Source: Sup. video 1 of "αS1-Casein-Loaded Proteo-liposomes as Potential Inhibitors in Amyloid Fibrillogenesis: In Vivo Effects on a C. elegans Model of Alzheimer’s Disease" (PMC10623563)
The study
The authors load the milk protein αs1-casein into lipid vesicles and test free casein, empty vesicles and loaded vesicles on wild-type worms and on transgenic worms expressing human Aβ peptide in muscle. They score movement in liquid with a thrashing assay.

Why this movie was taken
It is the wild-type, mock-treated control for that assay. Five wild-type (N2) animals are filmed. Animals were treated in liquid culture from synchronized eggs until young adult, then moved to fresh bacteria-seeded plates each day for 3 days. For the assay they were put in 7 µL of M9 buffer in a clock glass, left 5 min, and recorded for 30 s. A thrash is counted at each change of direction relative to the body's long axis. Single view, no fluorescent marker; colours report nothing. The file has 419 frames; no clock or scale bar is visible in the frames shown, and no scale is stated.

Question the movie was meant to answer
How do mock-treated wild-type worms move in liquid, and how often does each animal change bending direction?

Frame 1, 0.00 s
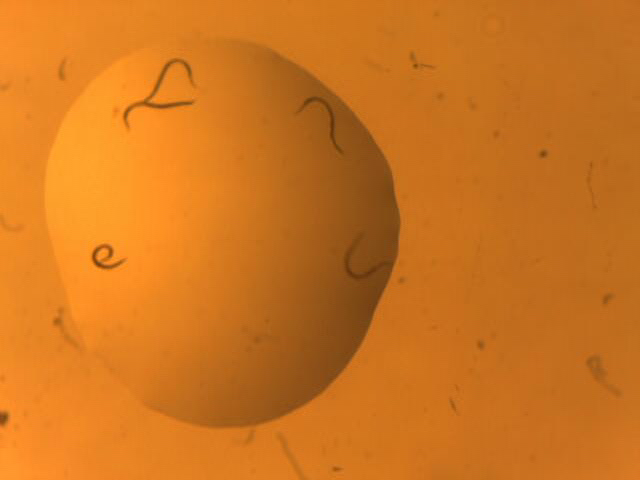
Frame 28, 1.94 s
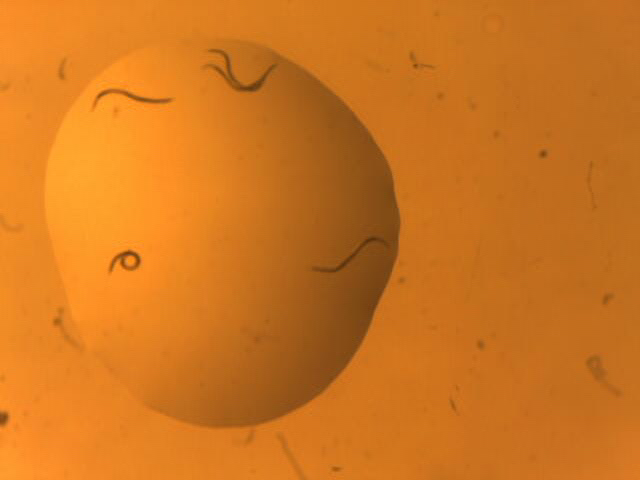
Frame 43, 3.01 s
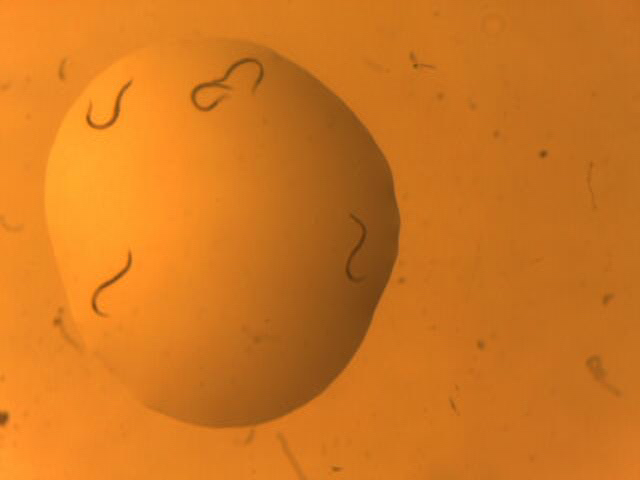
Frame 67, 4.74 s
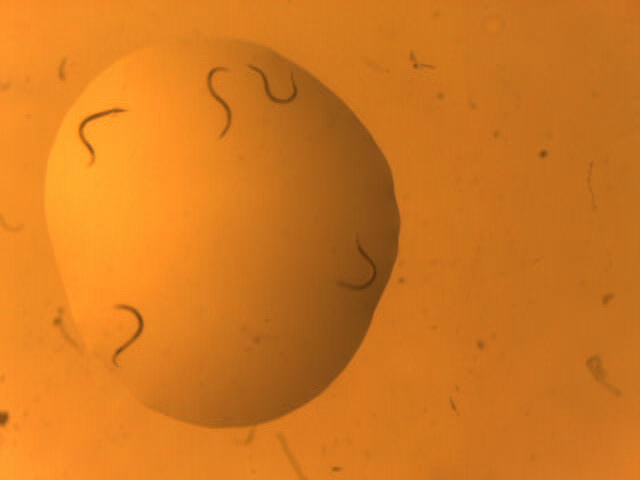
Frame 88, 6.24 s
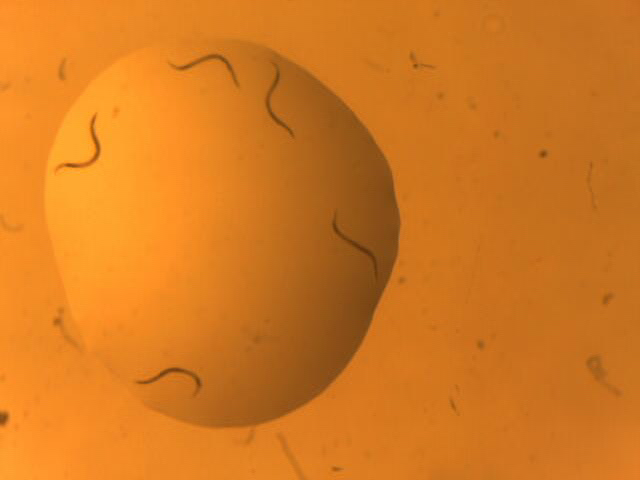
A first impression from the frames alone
Healthy worms lose thrashes to deep coils, so a low count need not mean weak muscle. Seen: every worm closes a loop or spiral at some time and reopens. At 13.0-13.7 s one stays looped while its partner's leading bend switches sides. My earlier timings give about 0.97 s per cycle with a closed coil and about 0.66 s without one. Inference: part of the worm-to-worm spread in thrash number comes from time spent turning rather than from muscle force or transmission. The background scores only direction changes, so a genotype or treatment that changes turning could shift the score without changing strength. Whether this happens in the Aβ worms cannot be seen here.

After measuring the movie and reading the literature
Coiling slows beats but hardly changes thrash scores
Swimming worms hold a bend longer when they curl into a deep coil, but this costs only about 5% of their bends, and in the one clip of Alzheimer's-model worms coiling does not explain why they thrash more slowly than healthy worms.

A worm in liquid bends from side to side, and the thrashing assay counts each change of side. The reader proposed that healthy worms lose counts when they curl into a loop, so that a low score need not mean weak muscle. The first half holds. The second, that turning could account for a shift in score, fails in the one AD clip available; muscle strength itself cannot be tested here.

I traced midlines of non-overlapping worms in all three movies. The trace gives 85.1, 55.5 and 78.6 bends per 30 s for wild type, AD mock and AD + LipCas; the authors counted 87.6, 56.4 and 72.8.

In wild type, half-cycles with a closed coil last 0.61 s against 0.34 s for the rest (17 of 289), and label shuffles within tracklets never reproduce the excess for deep bends. The event at 13.0-13.7 s is as described. Body axis changes more across deep bends, so 'turning' is reasonable inference. Deep bends began far from neighbours, not near them (1 of 32 within 0.15 body length), so contact is not the likely trigger. That every worm coils is clear for only four of five.

The cost is small. Removing deep bends lifts the wild-type rate from 85.1 to 89.3. Spread between tracklets barely falls (SD 10.0 to 8.8), and its relation to coil time is not significant (p=0.15, n=7). Neighbouring open beats are also slow, so part of the effect may be a slow state rather than the coil. Slowing over the clip (97.9 to 82.7) outweighs coiling.

The companion clips address what the reader could not see. AD mock worms show 2 deep bends in 115, and their open beat is itself slow: 0.489 s per half-cycle against 0.336 s. Coil-free rates of five AD tracklets (42-72) all lie below those of nine wild-type tracklets (72-101), though they nearly touch. The wild-type-to-AD gap is 29.6 on all beats and 33.0 coil-free; the LipCas gain is 23.1 and 27.8. Only the small LipCas-to-wild-type residue shrinks, 6.5 to 5.2.

Limits: one clip of five animals per group, lost identities, 19-44% of worm-frames excluded, uneven frames.

The source paper plots only thrash counts. Curling in swimming worms, scored apart from stroke rate, is established in CeleST and used in tau worms. What remains is a modest quantification.

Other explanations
1. Coiling creates the AD or treatment difference in score (the reader's suggestion). For: a coil delays the next reversal; LipCas tracklets with more deep time have lower rates (rho -0.88, n=6, p=0.02), but so do their coil-free rates. Against: AD mock coils least, and both differences grow on coil-free beats. About 5% for these clips.
2. Slow beats are just larger beats, with no distinct coil effect. For: overall rho of duration with end-to-end span -0.19. Against: among open wild-type bends rho 0.045, p=0.49. About 15%.
3. A slow state, in which a worm both coils and beats slowly, so the coil is a sign rather than the cause. For: neighbouring open beats are slower. Against: the deep half-cycle itself is longer still. About 30% as a contributor.
4. Coils are triggered by contact with another worm or the drop rim. Tested: in wild type only 1 of 32 deep bends began within 0.15 body length of another worm (open bends 6.2%), and deep bends began farther from neighbours (1.2 against 0.63 body lengths, p=0.0006). Rim (approximated by the hull of worm positions): 18 of 32 deep against 66% of open within 0.1 length; 12 of 32 were far from both. LipCas: 1 of 11 near a worm, 7 of 11 near the rim. Not supported, but overlapping worms were excluded, which biases against contact. About 12%.
5. Timing or curvature-filling artefact. For: uneven frames; curvature is assumed to stay on one side while closed. Against: rates match the authors within 3%, 2% and 8%, shuffles fail, contour views show coils held. About 4%.

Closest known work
PMC4102393 (CeleST, passages opened): nearest. It says swimming C. elegans 'can sometimes stop and curl up' into an O or 6 shape, scores Curling as percent of time separately from wave initiation rate (akin to manual body bends), and notes that wave initiation can drop for a few seconds within 30 s. Same: coil and stop, and separate scoring. Left as new: the per-coil cost in bends, and that coil-free comparison enlarges the difference in this Aβ clip pair.
PMC9186048 (passages opened): tau worms plus DDT, wave initiation and curling scored separately in swimming (curling 1.13-1.83% in the aggregating strain). Same logic; differs in protein, no per-beat cost in the passages read.
PMC5030097 (passages opened): coils as body wave plus head-curvature pulse in reorientation, on assay plates rather than in liquid.
PMC2729753 (passages opened): automated thrashing; names complete coiling as a difficulty for machine vision, in a parasitic nematode.
Srivastava 2009, on stochastic turning of swimming C. elegans, is a reference; my search did not return it and I have not read it, so it may already cover the turning part.

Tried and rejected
Frame-difference motion energy as a beat measure: dominated by uneven frame spacing. Any coil flag of >=1 frame: in the other clips it gives no difference (LipCas 27 flagged, p=0.99; AD mock 4 flagged, p=0.53), which goes against the effect; I attribute it to one-frame segmentation errors and used >=2 frames or span <0.45. In wild type the looser flag still shows it (0.54 against 0.336 s, n=24). Span thresholds 0.40-0.60 leave open rates of 88.8-90.0 (wild type) and 56.3-58.7 (AD mock). Wild-type correlation of tracklet rate with coil time: not significant (n=7, p=0.15). AD mock: the one coiling tracklet is among the fastest (66.0), opposite to the idea. Contact and rim as triggers: not supported. One short AD mock tracklet with a 6-frame coil (frames 20-25) was too short to enter the half-cycle set.

